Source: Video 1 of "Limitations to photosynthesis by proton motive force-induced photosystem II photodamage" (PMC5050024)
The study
The authors use Arabidopsis thaliana plants with altered chloroplast ATP synthase to ask how the proton motive force across the thylakoid membrane affects photosynthesis. In the "minira" lines, a knockout of the ATP synthase γ-subunit gene ATPC1 is complemented with ATPC1 carrying amino acids from its paralog ATPC2. The first number in a line's name denotes the mutation, the second the independent transformation event.

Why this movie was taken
It is day one of a three-day whole-plant chlorophyll fluorescence screen, with constant 100 μmol photons m−2 s−1 light, as in the growth chamber, over a 16 h photoperiod. Colour is not a stain: it codes the calculated quantum efficiency of photosystem II (ΦII), from magenta (high) to blue (low). The labelled 4 × 4 grid shows one wild-type plant (Ws-2, top left) and 15 minira lines, about three weeks old. There are 16 frames, taken hourly; the printed clock runs from 06:59 to 21:59. No scale bar is shown.

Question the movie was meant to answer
How does ΦII compare between wild type and each minira line, and does it change during a day of constant light?

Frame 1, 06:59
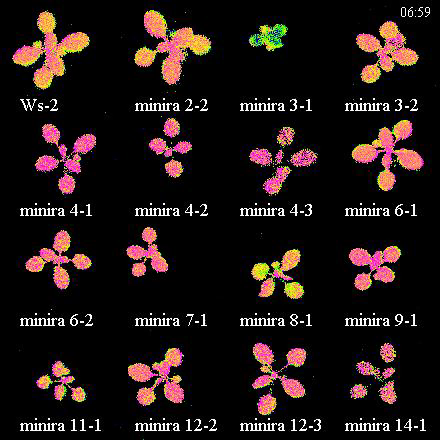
The thylakoid membranes in these rosettes are converting absorbed light into electron flow, and ΦII reports the fraction of light absorbed by photosystem II that drives photochemistry. Electrons pass from photosystem II through cytochrome b6f to photosystem I while protons build up in the lumen; ATP synthase lets them out and makes ATP. It is known from other work that when proton efflux slows, the proton motive force rises: an acidic lumen switches on energy dissipation (qE) and slows b6f (PMC5413553), while a strong electric field can promote charge recombination in photosystem II (PMC8644300), a route to damage. Altering the γ-subunit probes this balance.

At the first time point, Ws-2 and most minira plants use light efficiently, and Ws-2 lies toward the lower end of this group. The 4-series and 9-1 are clearly above it and 7-1, 12-2, 12-3 and 14-1 moderately so, though speckle in 4-3 and 14-1 limits fine comparison. Minira 3-1 is the clear exception, a tiny rosette with low, patchy ΦII, whereas 3-2, with the same mutation, is near wild type, so transgene expression probably matters too. Minira 8-1 is intermediate: two rounded outer blades and a small rounded inner leaf are least efficient, while the narrow inner leaf stays high. One frame cannot separate qE from photodamage; low ΦII at this hour could be carried over from earlier days or induced quickly by light.

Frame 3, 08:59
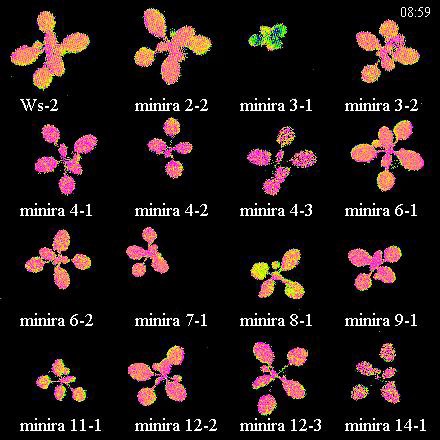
Photosynthesis is close to steady state: after two more hours of constant light, Ws-2 and 2-2 edge up very slightly, as if finishing their morning induction, and no plant shows a larger shift in ΦII. Wild type and most minira lines keep their high efficiency, so electron flow probably still matches proton efflux through ATP synthase and the use of ATP and NADPH.

Minira 3-1 stays low, but unevenly from leaf to leaf: two rounded outer blades and an overlapping inner leaf are worst, while two other blades do better. The pattern is not a gradient from centre to edge. Minira 8-1 keeps its less efficient rounded blades. From other work, qE responds within minutes, so these lines have probably already settled under this light. Stable low ΦII fits sustained qE, or photodamage held in balance by repair. Rapidly accumulating net damage is less likely, because neither line visibly worsens.

Leaves shift slightly, most clearly in 8-1, where a narrow inner leaf comes to lie against or over a neighbouring blade within the first hour. Growth or leaf movement could both do this, so changes where they overlap need not mean changed photochemistry.

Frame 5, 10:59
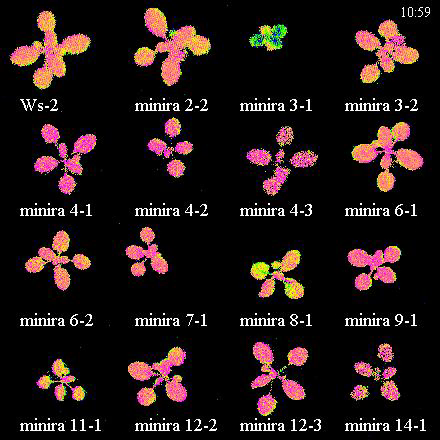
Photosystem II efficiency holds steady four hours into constant light, in wild type and in the limited lines. In minira 8-1, the base of the outer blade beside the shifted inner leaf looks less efficient at 09:59 but is back near its starting value by 10:59, and the plant as a whole does not change. Overlap by the narrow inner leaf or hourly variation explains this better than new damage. The rounded blade across the rosette stays low without a confirmed drop, and a third outer blade stays more efficient, so genotype alone does not set the response; leaf age or local light exposure probably contributes.

This stability fits quenching that has already reached its working level, or photosystem II damage matched by repair. ΦII alone cannot tell which.

Minira 3-1 remains low: its worst patches vary from hour to hour with no clear trend yet. Ws-2 and the other lines also hold, so there is no chamber-wide shift. Many rosettes cover slightly more area than at 06:59, probably through blade growth.

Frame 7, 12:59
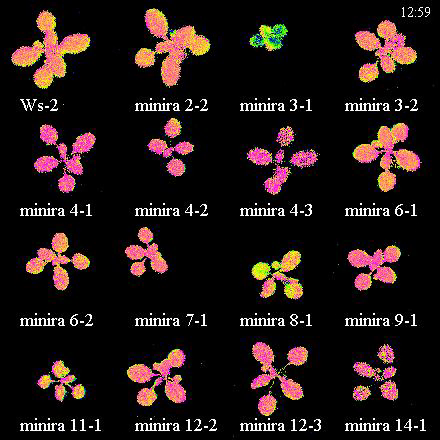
Leaf posture begins to change while photosynthesis stays nearly steady. The blades of 6-1 and, less strongly, 6-2 draw inward, shrinking the overhead outline of 6-1 by almost a tenth since 10:59. Blade growth would enlarge the outline, so the leaves are probably starting to rise.

Six hours in, Ws-2 shows no sustained drop and the 4-series stays more efficient, which suggests that proton efflux still keeps pace with electron flow in these plants at this modest light.

Minira 8-1 slips only slightly, mainly in its more efficient outer blade. The rounded blade across the rosette shows little further drop, and low ΦII at the base of the blade beside the narrow inner leaf does not spread. Probably photosystem II damage is nearly matched by repair, or quenching has almost levelled off; ΦII alone cannot tell which.

Minira 3-1 edges down a little, its least efficient pixels growing from about 15% to 20% of the plant. Two rounded blades and an inner leaf remain worst while other blades do better, so whatever limits it is long-lasting and differs between leaves.

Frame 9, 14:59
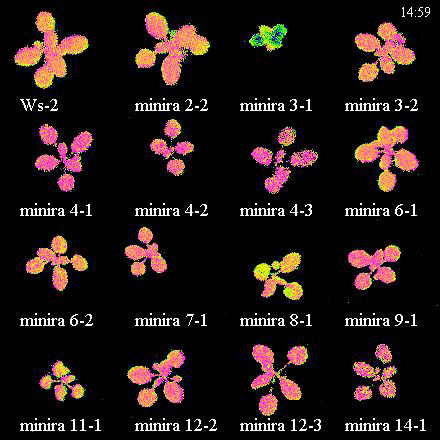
Many rosettes are probably raising their leaves: outer blade tips draw inward in Ws-2, 2-2, 4-2, 4-3, 6-1 and 6-2, shrinking the overhead outline, which growth alone would not do. In other work, a tip moving closer to the rosette centre marks an upward leaf movement (PMC3489599), and Arabidopsis rosettes show daily rhythms of leaf inclination set by the clock and the light cycle (PMC6534809).

Photosystem II efficiency is flat in Ws-2, but minira 7-1 steps down between 12:59 and 14:59, losing about half of its margin above wild type; 6-1, 6-2 and 9-1 slip slightly too. The losses are small and leave these plants at or above Ws-2. Leaf angle is an unlikely common cause, because 7-1 hardly draws in and Ws-2 draws in without losing ΦII. A slightly tighter limit on proton efflux or on ATP and NADPH use is one guess.

In minira 8-1, the inner leaf also shifts and the darkest pixels at the neighbouring blade's base disappear, so overlap probably deepened that patch. The opposite blade stays inefficient, and the third, better blade slips further, supporting a real photochemical limit. Minira 3-1 is still strongly limited, without recovery.

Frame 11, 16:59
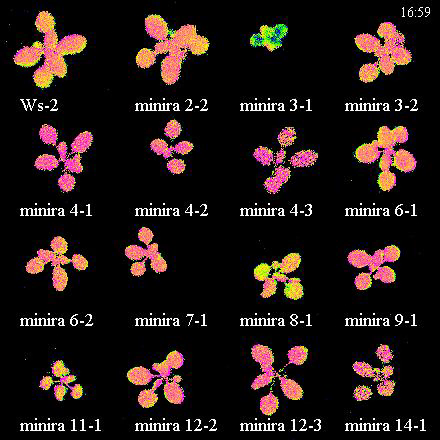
Photosystem II efficiency is holding nearly constant ten hours into the photoperiod while the leaves keep repositioning. Minira 7-1 and 6-1 stay at the slightly lower level they reached by 14:59, so their loss is neither recovering nor progressing. Outer blade tips draw further inward in 3-2 and slightly in 2-2 and 6-1, as expected if the leaves are still rising. Ws-2 draws in at 15:59 but has opened again by 16:59, so wild type is probably already past its highest leaf position. ΦII across the main blades does not follow the movement. Thin low-ΦII margins on Ws-2 and 6-1 could come from leaf angle or slight image misalignment, so they are weak evidence of stress.

In minira 8-1, the outer blade beside the narrow inner leaf changes its outline and stays inefficient, perhaps slightly more so by 16:59. Tilt and overlap change there too, so I would not call this renewed decline. The opposite blade remains low without a clear trend. Minira 3-1's worst patches deepen and ease within the usual flicker. Neither line recovers, which fits long-lived quenching or photodamage balanced by repair; ΦII still cannot separate them.

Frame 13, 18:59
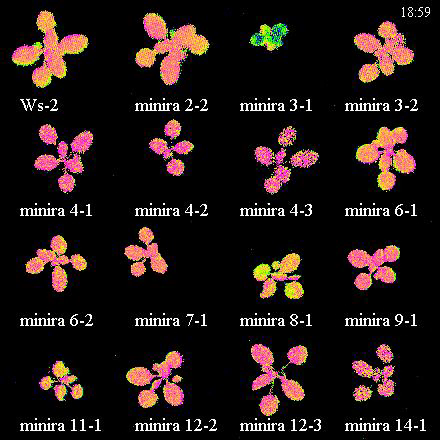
Photosynthesis in the main blades is steady over these two hours, with no further ΦII change in Ws-2 or most minira lines. Minira 7-1 and 6-1 keep their small midday loss, so any tightening of proton efflux or of ATP and NADPH use there has stopped progressing.

One small rounded leaf of Ws-2, perhaps a cotyledon, does lose ΦII step by step, at the base of a side blade. The visible part shrinks as that blade moves over it, so covering or shading probably contributes; ageing of the small leaf could too.

Leaf movement is no longer uniformly inward. Side blades of Ws-2 and 3-2 reach outward again, while 6-1 stays drawn in. This may be early lowering after the rise, with blade expansion added; an overhead view cannot separate them.

In minira 8-1, the narrow inner leaf now lies clear as a strip beside the outer blade. That blade stays slightly low at 17:59 and returns to its earlier range by 18:59, so the dip at 16:59 was temporary; overlap or tilt is a likely cause but not shown. Both opposing outer blades remain inefficient. Minira 3-1 also stays strongly limited, without recovery.

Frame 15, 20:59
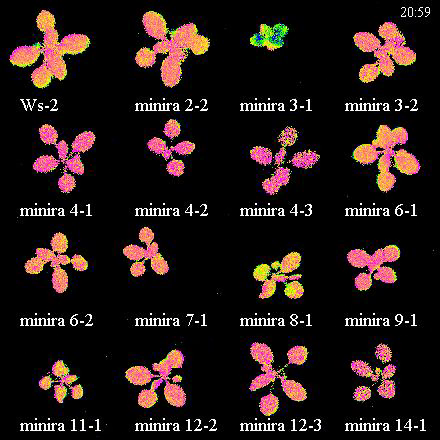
Many rosettes are spreading again, probably because their leaves are lowering after the afternoon rise while blades also expand. Outer tips move outward in Ws-2, 2-2, 3-2, 4-3 and 6-2, and now in 6-1, which was still drawn in at 18:59. Expansion alone would not explain the earlier inward phase, so a shared diel rhythm in leaf angle, with growth added, fits better. The overhead view cannot measure each contribution.

Photosystem II efficiency in the main blades does not follow this movement. Wild type stays at its morning level, and the small losses in 7-1 and 6-1 do not reverse as the leaves spread, so they were not simply an effect of leaf angle. The small rounded leaf at the base of a Ws-2 side blade reaches its lowest ΦII at 19:59 and is still low at 20:59, now mostly hidden behind that blade; this is a local change, not a wild-type decline.

In minira 8-1, the two opposing outer blades look marginally better by 20:59, but this is no larger than earlier flicker and not yet recovery. A small inner leaf dips at 19:59 and returns. Minira 3-1 remains strongly limited, consistent with sustained quenching or damage balanced by repair.

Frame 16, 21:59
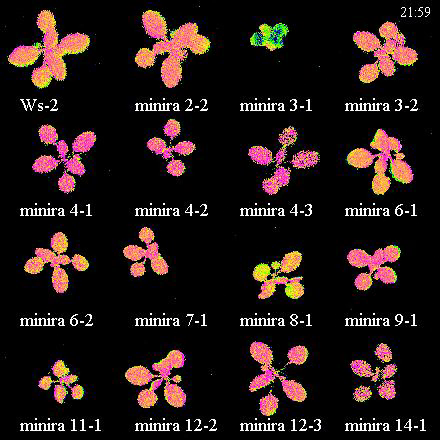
The minira 6-1 shoot shifts or tilts as a unit: three outer blades move the same way, the opposite blades narrow in outline, and a small inner leaf is exposed. Leaning of the shoot probably contributes. This differs from the spreading up to 20:59, when blades on opposite sides both moved outward. Ws-2 and 3-2 still reach slightly outward, as lowering or expansion would predict. ΦII in 6-1 barely changes; its thin low inner margin is probably motion between exposures.

In minira 8-1, the narrow leaf swings back against the outer blade, and that blade loses its slight gain, so the gain was flicker or a change in overlap, not recovery. The blade across the rosette holds its low value. Minira 3-1 also stays strongly limited.

After fifteen hours, Ws-2 keeps its initial ΦII and the 4-series remains above it. Minira 7-1, 6-1 and 6-2 end lower than they began: 7-1 only a little above wild type, 6-2 close to it and 6-1 level with it. The lasting deficits in 3-1 and 8-1 fit a restricted ATP synthase, but sustained qE and repair-balanced photodamage remain unresolved. Constant, modest light exposes differences between plants more than progressive decline.

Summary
Thylakoid electron transport pumps protons into the lumen, and ATP synthase releases them to make ATP. From other work, slow release raises the proton motive force, which can induce qE, slow cytochrome b6f (PMC5413553) and promote photosystem II damage. ΦII reports the net effect on photosystem II, not the force itself.

From 06:59 to 21:59, Ws-2 and several lines kept nearly constant ΦII, so electron flow probably stayed matched to proton efflux and to ATP and NADPH use. Minira 7-1, 6-1, 6-2 and 9-1 lost a little ΦII around midday, from about 11:00 to 15:00, then levelled off. Minira 3-1 was strongly limited from the first frame, edged down slightly by midday and did not recover. Minira 8-1 kept less efficient rounded outer blades and dipped only slightly in the afternoon; brief changes beside its narrow inner leaf probably reflected overlap.

Meanwhile, leaves moved. Rosettes drew inward from about 11:00, were most compact around 15:59–16:59 (6-1 stayed compact until 18:59), and spread again by evening, probably through diel changes in leaf angle plus growth. Minira 6-1 shifted as a unit at the end. ΦII of the main blades did not follow these movements, but a small Ws-2 leaf lost ΦII after about 16:00 as a neighbouring blade covered it.

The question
The movie answers this partly. Minira 3-1 has much lower ΦII than wild type in every frame, and 8-1 has moderately lower ΦII, mainly in its rounded blades. The 4-series and 9-1 are above Ws-2 all day; 12-2, 12-3 and 14-1 are moderately above; 2-2 and 3-2 are close to it, and 11-1 ends slightly below. The large differences are present at the start and persist. Within the day, Ws-2 returns to its starting level, while 7-1, 6-1 and 6-2 drift down toward it, 7-1 most clearly. Single plants, pixel noise and no numerical scale limit small comparisons. ΦII alone cannot show whether qE, photodamage or slowed b6f causes the deficits. Companion maps of these plants on the same day show high qE in the same least efficient leaves of 3-1, raised qI in that plant, and milder rises of both in 8-1, so both processes probably contribute. Both maps ease over the day without a rise in ΦII, so slowed b6f may add to the limit; leaf movement also disturbs those maps. How plants respond to stronger or fluctuating light is not tested here.

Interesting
1. Minira 3-1 and 3-2 share a mutation, yet only 3-1 is tiny and inefficient throughout. Transgene expression or insertion site may set how much functional ATP synthase accumulates. The difference is clear, the cause a guess. Immunoblots for the γ-subunit and electrochromic-shift measurements of proton conductivity in replicate plants would test it.

2. Leaves of one plant differ. In 8-1, two rounded outer blades and a small rounded inner leaf are least efficient, while longer blades and the narrow inner leaf do better; in 3-1, two rounded blades and an overlapping inner leaf are worst. Older leaves may carry accumulated damage or have less ATP synthase. I am sure of the differences between leaves, but age is a guess from shape. Age-matched leaves, Fv/Fm after dark recovery and lincomycin to block repair would separate these causes.

3. The 4-series has high ΦII but rosettes smaller than Ws-2, most clearly 4-2, though many other lines are small too. Growth may be limited by something other than photosystem II efficiency, such as delayed germination or carbon use. The size difference is visible, but from few plants. Replicated growth curves with CO2 uptake would test it.

4. Minira 7-1 loses over half of its margin above Ws-2 around midday and does not regain it, although the light is constant. Tightening proton efflux or slower use of ATP and NADPH are guesses. The drift is measurable but small and from one plant. Proton conductivity and CO2 uptake through the day would test it.

